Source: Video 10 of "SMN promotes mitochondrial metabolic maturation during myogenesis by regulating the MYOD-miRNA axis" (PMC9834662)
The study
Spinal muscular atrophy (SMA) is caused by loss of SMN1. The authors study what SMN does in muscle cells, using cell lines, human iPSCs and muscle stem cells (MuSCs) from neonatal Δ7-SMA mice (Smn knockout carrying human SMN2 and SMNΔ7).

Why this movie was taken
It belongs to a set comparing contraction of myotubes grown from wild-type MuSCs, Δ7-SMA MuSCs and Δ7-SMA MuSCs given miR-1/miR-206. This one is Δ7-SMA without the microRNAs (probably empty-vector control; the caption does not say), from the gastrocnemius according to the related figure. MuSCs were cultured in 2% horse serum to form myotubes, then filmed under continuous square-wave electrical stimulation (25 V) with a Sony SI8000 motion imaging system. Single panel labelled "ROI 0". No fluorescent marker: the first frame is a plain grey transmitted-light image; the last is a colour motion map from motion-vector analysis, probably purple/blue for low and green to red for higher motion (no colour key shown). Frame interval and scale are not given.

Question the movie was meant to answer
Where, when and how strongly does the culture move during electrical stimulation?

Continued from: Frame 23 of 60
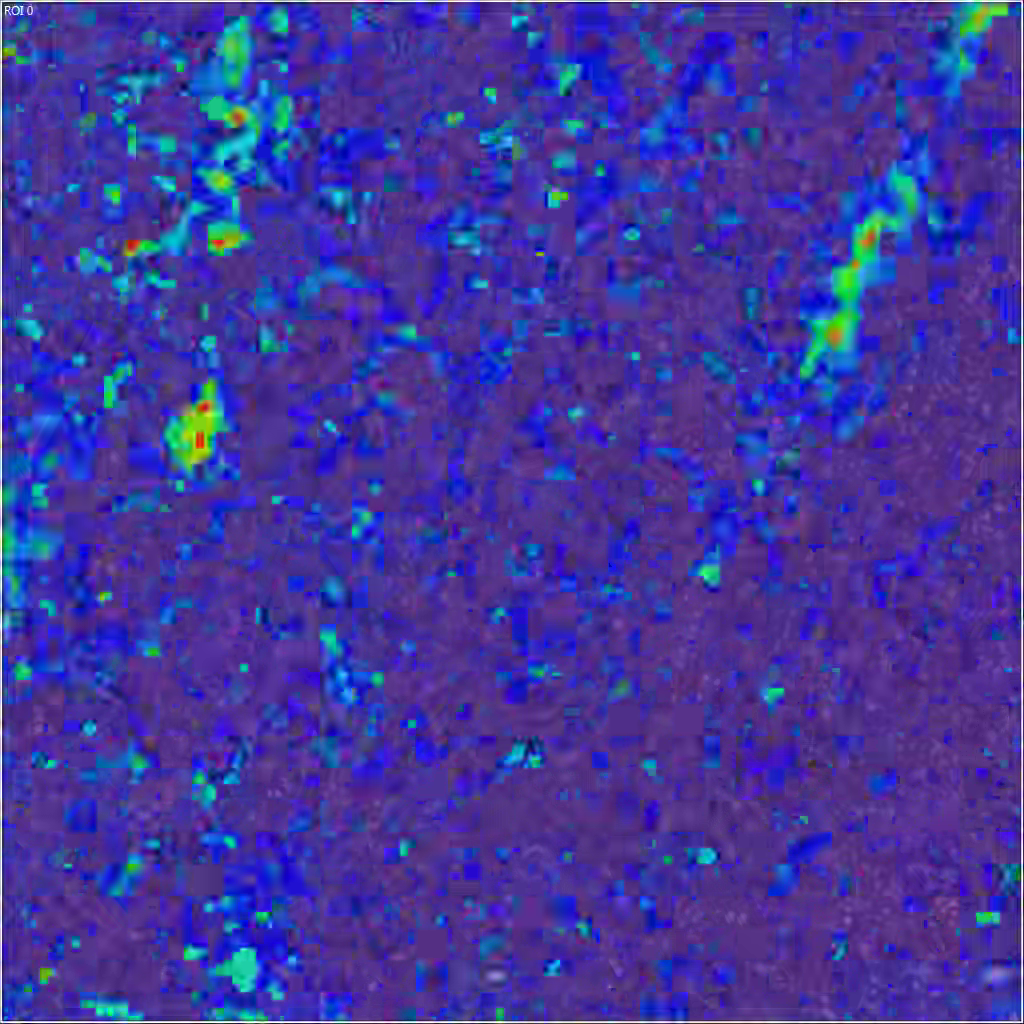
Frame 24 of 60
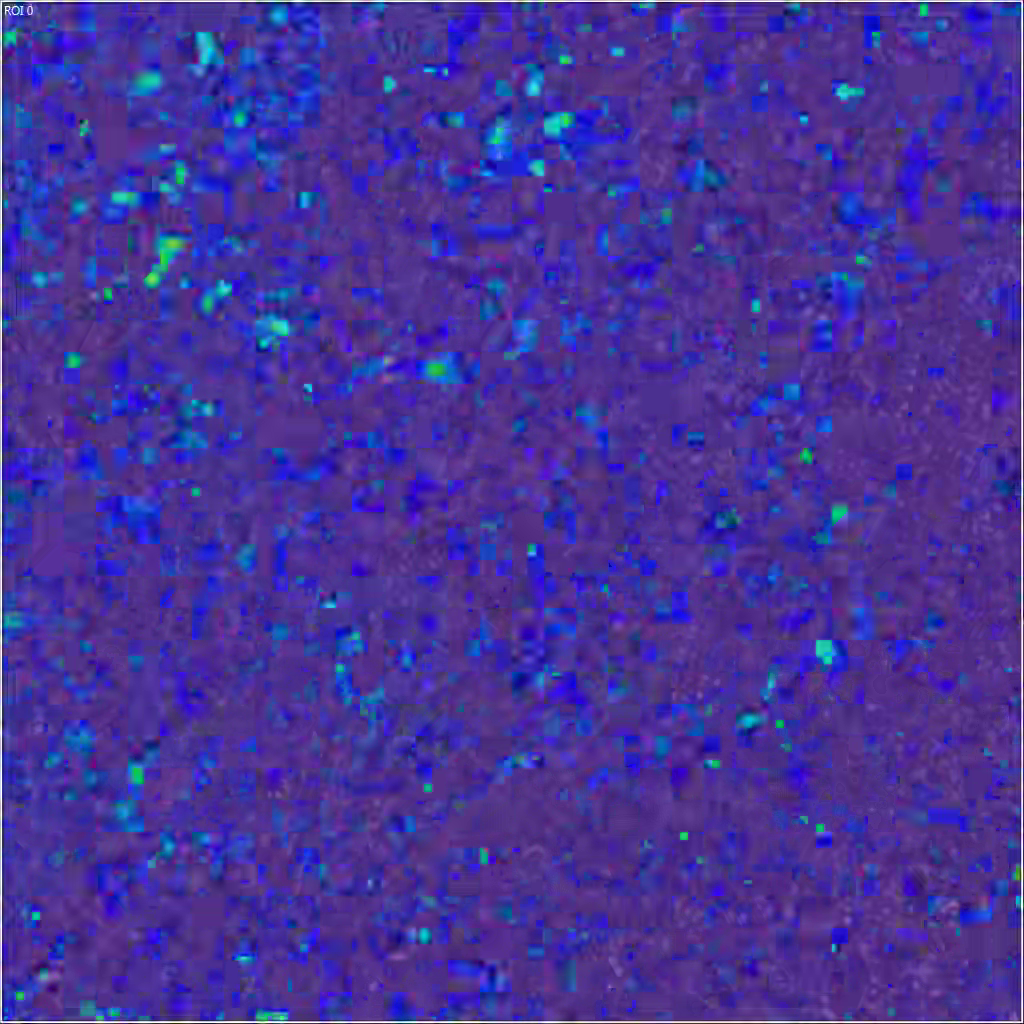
The myotubes have stopped moving, but they are still contracted. The upper side myotube and the beaded track opposite it have both fallen close to background within one frame interval, and no new long track has joined in. In the transmitted-light recording of the same culture, the broad zone, the converging pair and the curved part of the side myotube all remain displaced by nearly their full amount. They are therefore held short three frames after the shared onset, presumably because calcium is still high enough to keep cross-bridges attached. The late pair of stretches is displaced too, so early and late responders are now short at the same time.

Near the former beaded track a short, weaker streak remains, only a little stronger than the scattered flicker. The compact spot that moved strongly below that track has also gone quiet. As after the first burst, stillness on the motion map marks the end of movement, not the end of contraction.

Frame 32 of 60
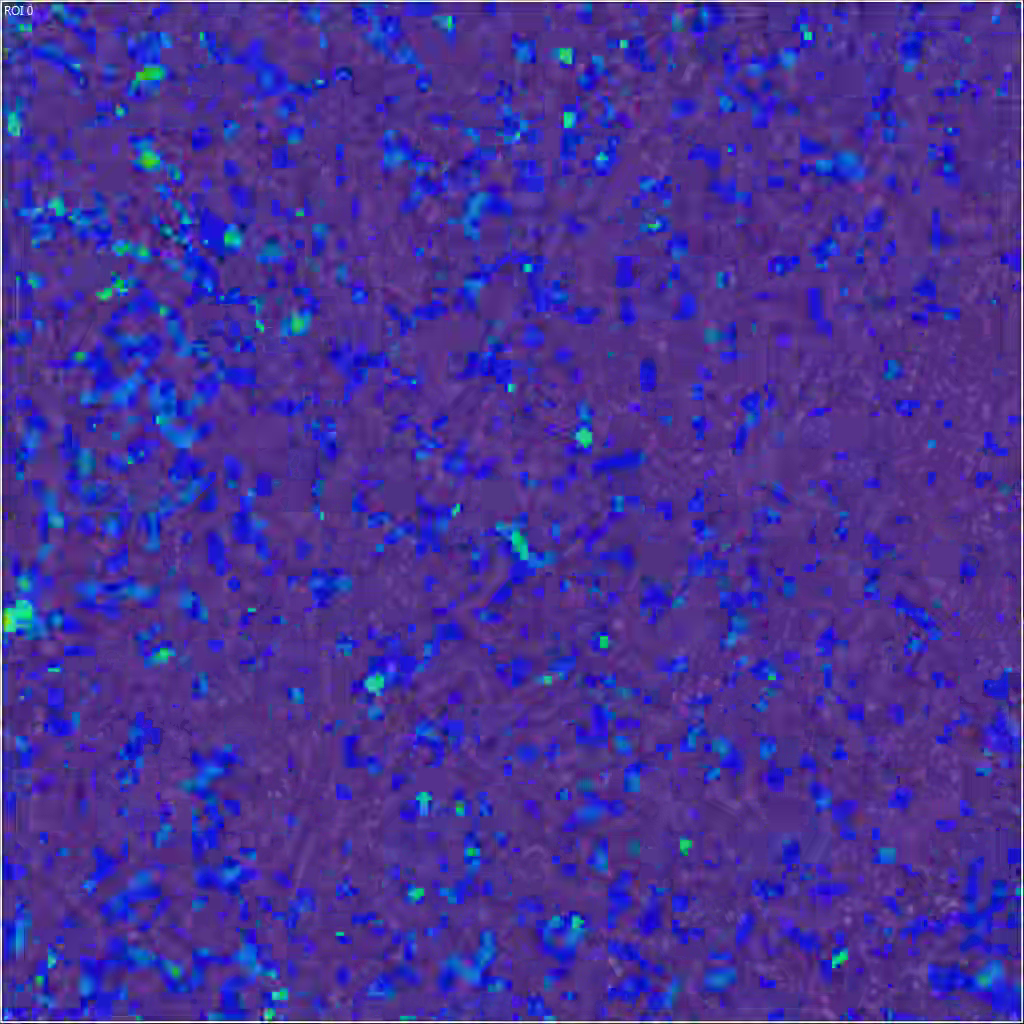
The Δ7-SMA myotubes lengthen back to near rest in this interval, in a set order. Four frames after the shared onset, weak movement runs along the converging pair out to the field edge. One frame later the narrow core of the broad zone moves at the opposite edge for about two frames, and the curved part of the side myotube stays weakly active over the same period. In the transmitted-light recording these cells move back toward their starting positions, so this is relaxation rather than a feeble new twitch.

Shortening took one or two frames, was held for about four, and is undone over several more. That asymmetry explains why lengthening is so faint on a map of speed. SERCA clearing calcium while stretched attachments recoil would give such a slow return. The pair released before the others, so cells differ in how long they stay active or in how firmly they are anchored.

All tracks then fade. The scatter that remains forms no lines, so vibration or matching noise probably explains it.

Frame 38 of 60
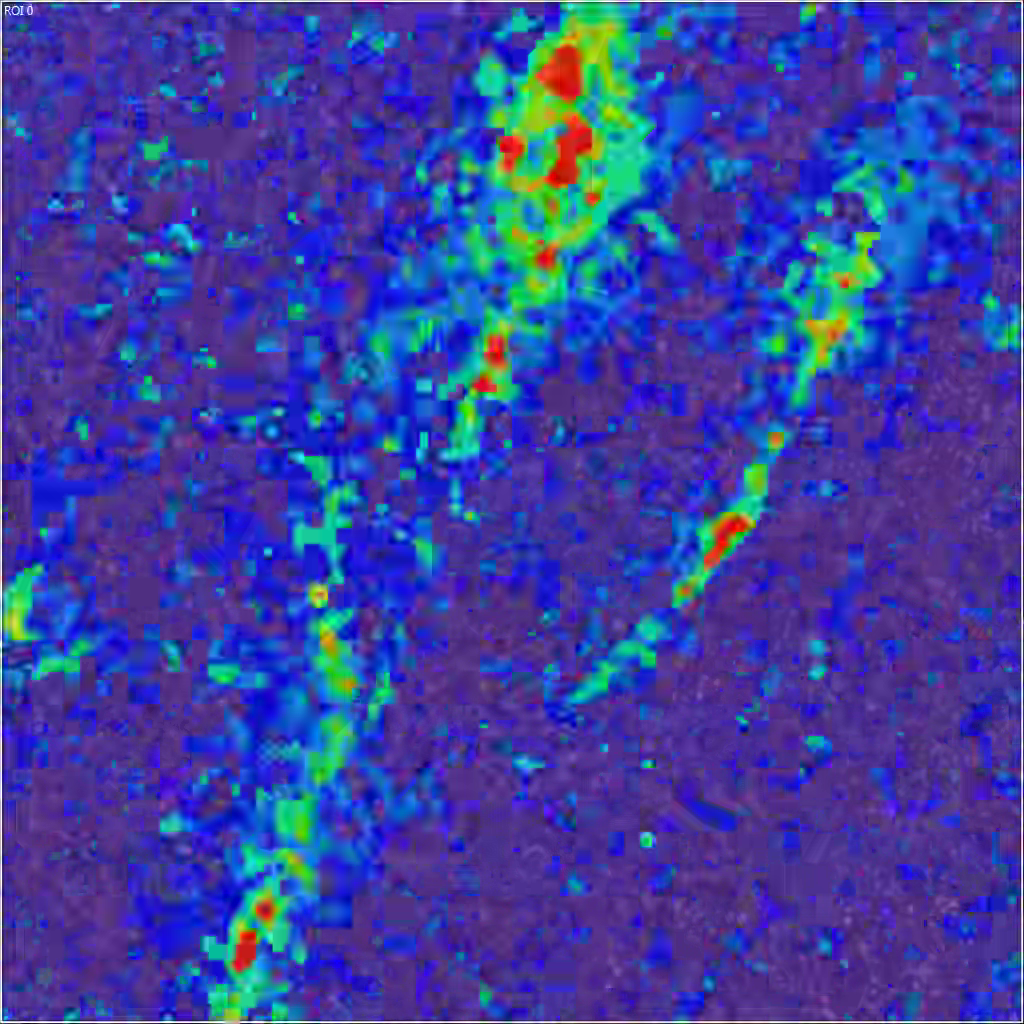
Several Δ7-SMA myotubes have contracted strongly together for the third time. Only scattered flicker came before, then within one frame interval three long tracks moved: a broad zone tapering into a beaded line, a track beside the converging pair reaching the field edge, and a curved one opposite. A smaller patch at another field edge moved too. The simultaneous start in separated tracks again favours a common trigger, presumably the field pulse.

The three shared rounds are evenly spaced, 16 and then 17 frames apart, so one regular pulse at about that interval explains them without missed responses. The lone contraction of the converging pair fell between rounds and is better explained as spontaneous.

The same cells answer each time, so they recover fully rather than tire. In the transmitted-light recording the broad zone slides about as far as in the earlier rounds, although the map looked weaker last time. The broad zone's surrounding fringe probably includes passive cells being dragged, while much of the culture beyond the curved track barely moves.

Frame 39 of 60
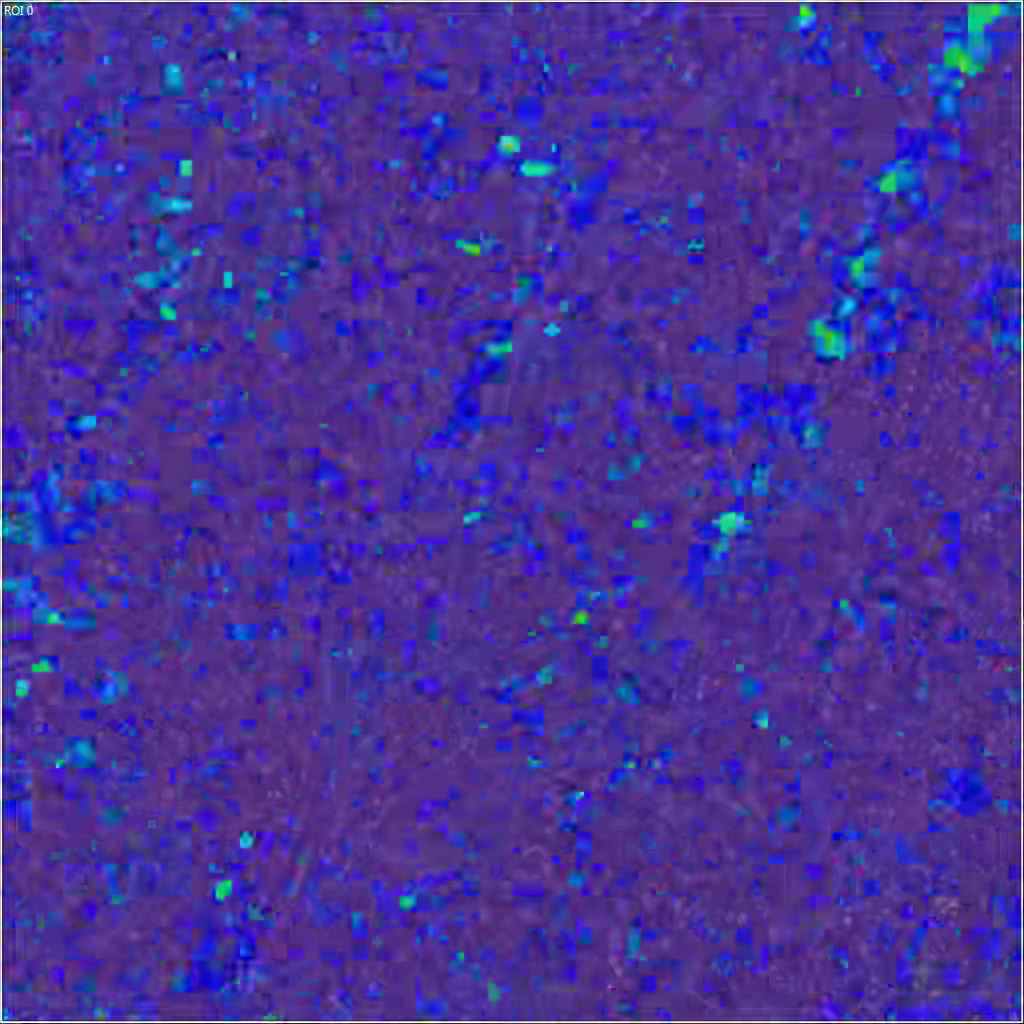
Movement has ended within one frame interval in most of the responding Δ7-SMA myotubes, but they remain contracted. The track beside the converging pair and the broad zone are both close to background, with only a few isolated spots left, while the transmitted-light recording shows them held at full displacement, as after the earlier rounds.

The exception is the curved side myotube. Its middle has nearly stopped, but its upper part now moves weakly in a broken line that reaches the field edge, where little moved a frame earlier. Late movement appeared there after both earlier rounds too. In the transmitted-light recording this upper stretch is first pulled toward the middle of the cell by the shared twitch; then its lower end moves back while its field-edge end moves inward. Its ends draw together, so it is shortening late, not recoiling. It may be a second cell lying end to end, or a segment that activates later than the rest.

Elsewhere no lengthening movement appears yet, in keeping with cells still held short.

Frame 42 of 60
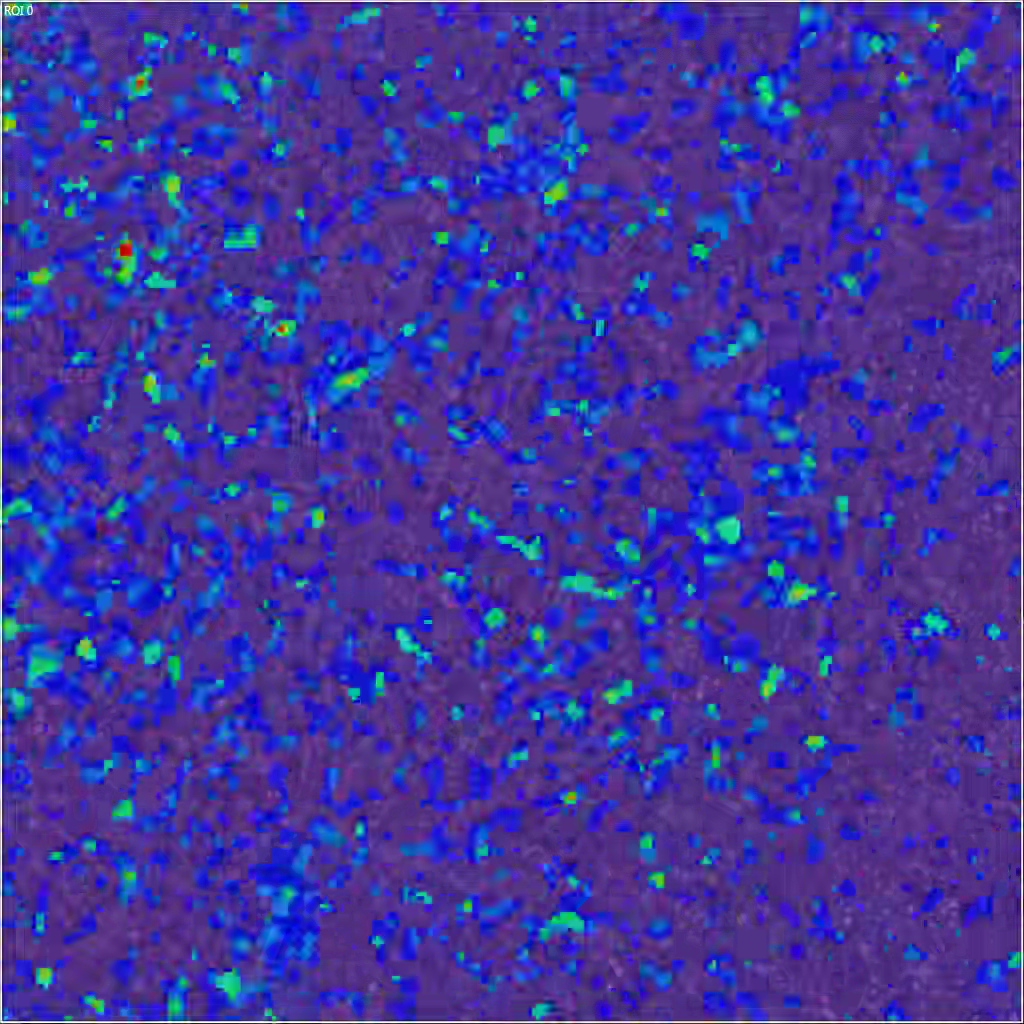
The late responders complete their contraction, and then the first cells start to lengthen. Two frames after the shared twitch the upper side myotube still moves weakly, more smoothly and further down, while a compact stretch of the beaded myotube on the opposite side moves fairly strongly for one frame. That stretch moved at the same delay after both earlier rounds. Because its ends draw together in the transmitted-light recording, it is a repeatable late contraction rather than recoil or a shifting cell cluster.

The myotubes that twitched first stay short meanwhile. Four frames after the twitch, weak movement returns along the lower end of the converging pair, and the transmitted-light recording shows that pair already sliding back, ahead of the broad zone. This repeats the order of the previous round. Differences in calcium clearance, or in the pull of attachments, could make it release first.

The widespread flicker at the end forms no long tracks elsewhere, so vibration or matching noise is likelier than a new twitch. Without wild-type cells here, neither the late contraction nor the slow release can be attributed to SMN loss.

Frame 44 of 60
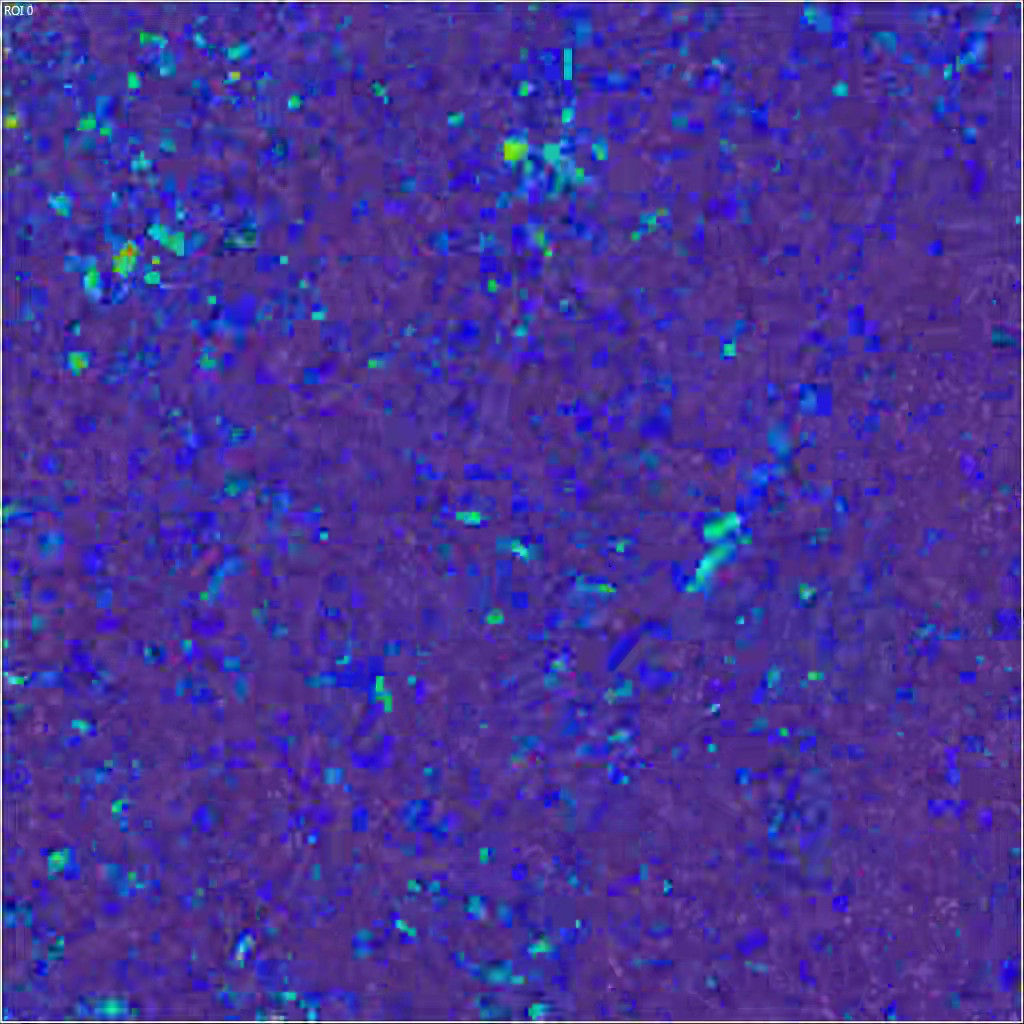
The Δ7-SMA myotubes are lengthening after the shared twitch, each moving weakly as it returns toward rest. A narrow stretch reaching in from the field edge moves moderately, then breaks up within one frame into a small patch and scattered remnants. It is the core of the broad zone, which moved in the same way five frames after the previous shared onset.

On the opposite side, the curved part of the side myotube now moves in two streaks along the shared diagonal, with a fainter extension further up. In the transmitted-light recording the broad zone and the curved cell are both sliding back along the path they took when they shortened. Relaxation therefore fits, rather than spontaneous partial activity.

The lag of five or six frames from onset matches the last round, which suggests that each cell keeps a characteristic duration of activity. SERCA clearing calcium and recoil of stretched attachments would drive this return, though the map alone cannot separate them.

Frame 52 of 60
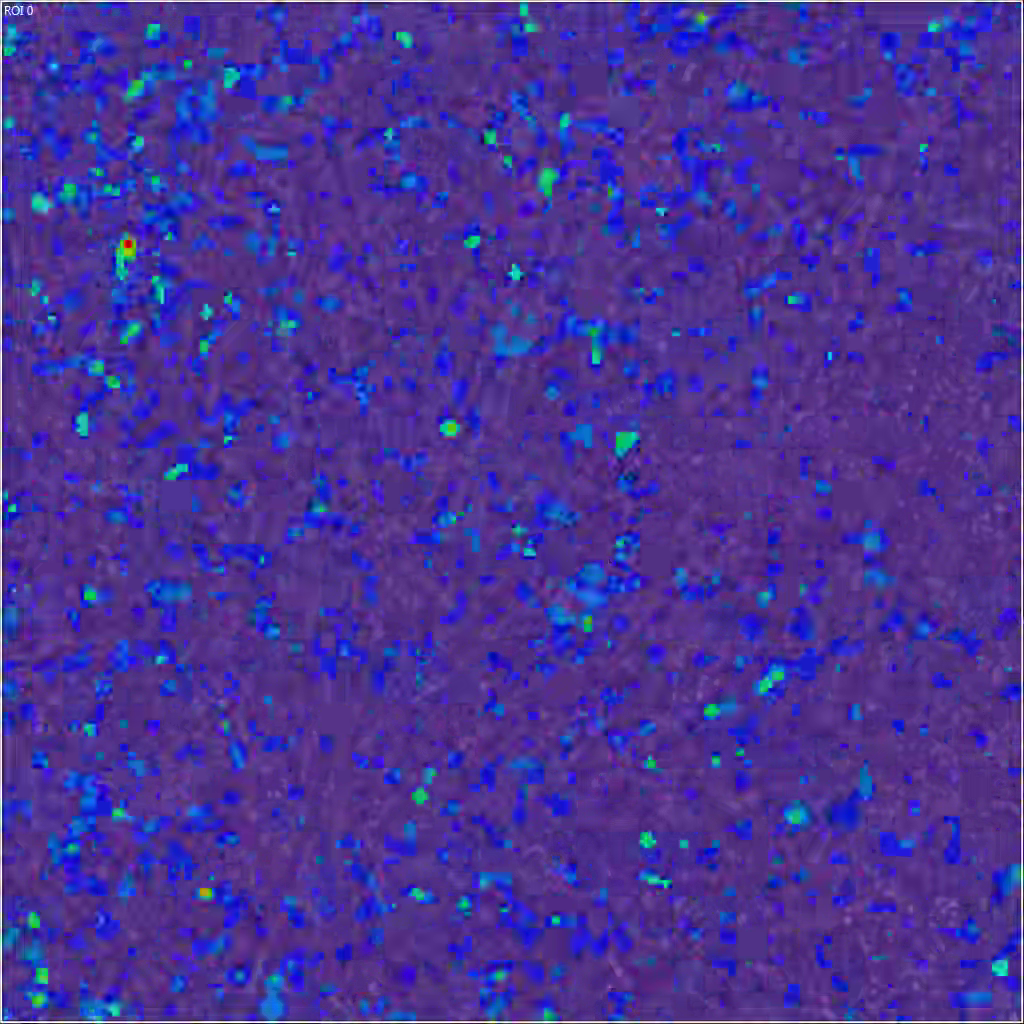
The Δ7-SMA myotubes finish relaxing in this interval, too slowly for the map to show. In the transmitted-light recording the broad zone, still partly displaced at the start, slides back close to rest over about five frames, while on the map no long track rises above the flicker. The streaks in the curved side myotube have stopped by the next frame, with only a compact patch briefly active off to their side.

The quiet does not need a missed pulse. Shared rounds have come 16 and 17 frames apart, and only 14 frames have passed since the last one, so the next would fall just after this interval. The time near rest would let calcium stores refill and sodium channels recover, though neither is reported here.

One tiny strong spot keeps reappearing in the same place without extending along any cell, so a loosely attached rounded cell or debris is likelier than contracting muscle.

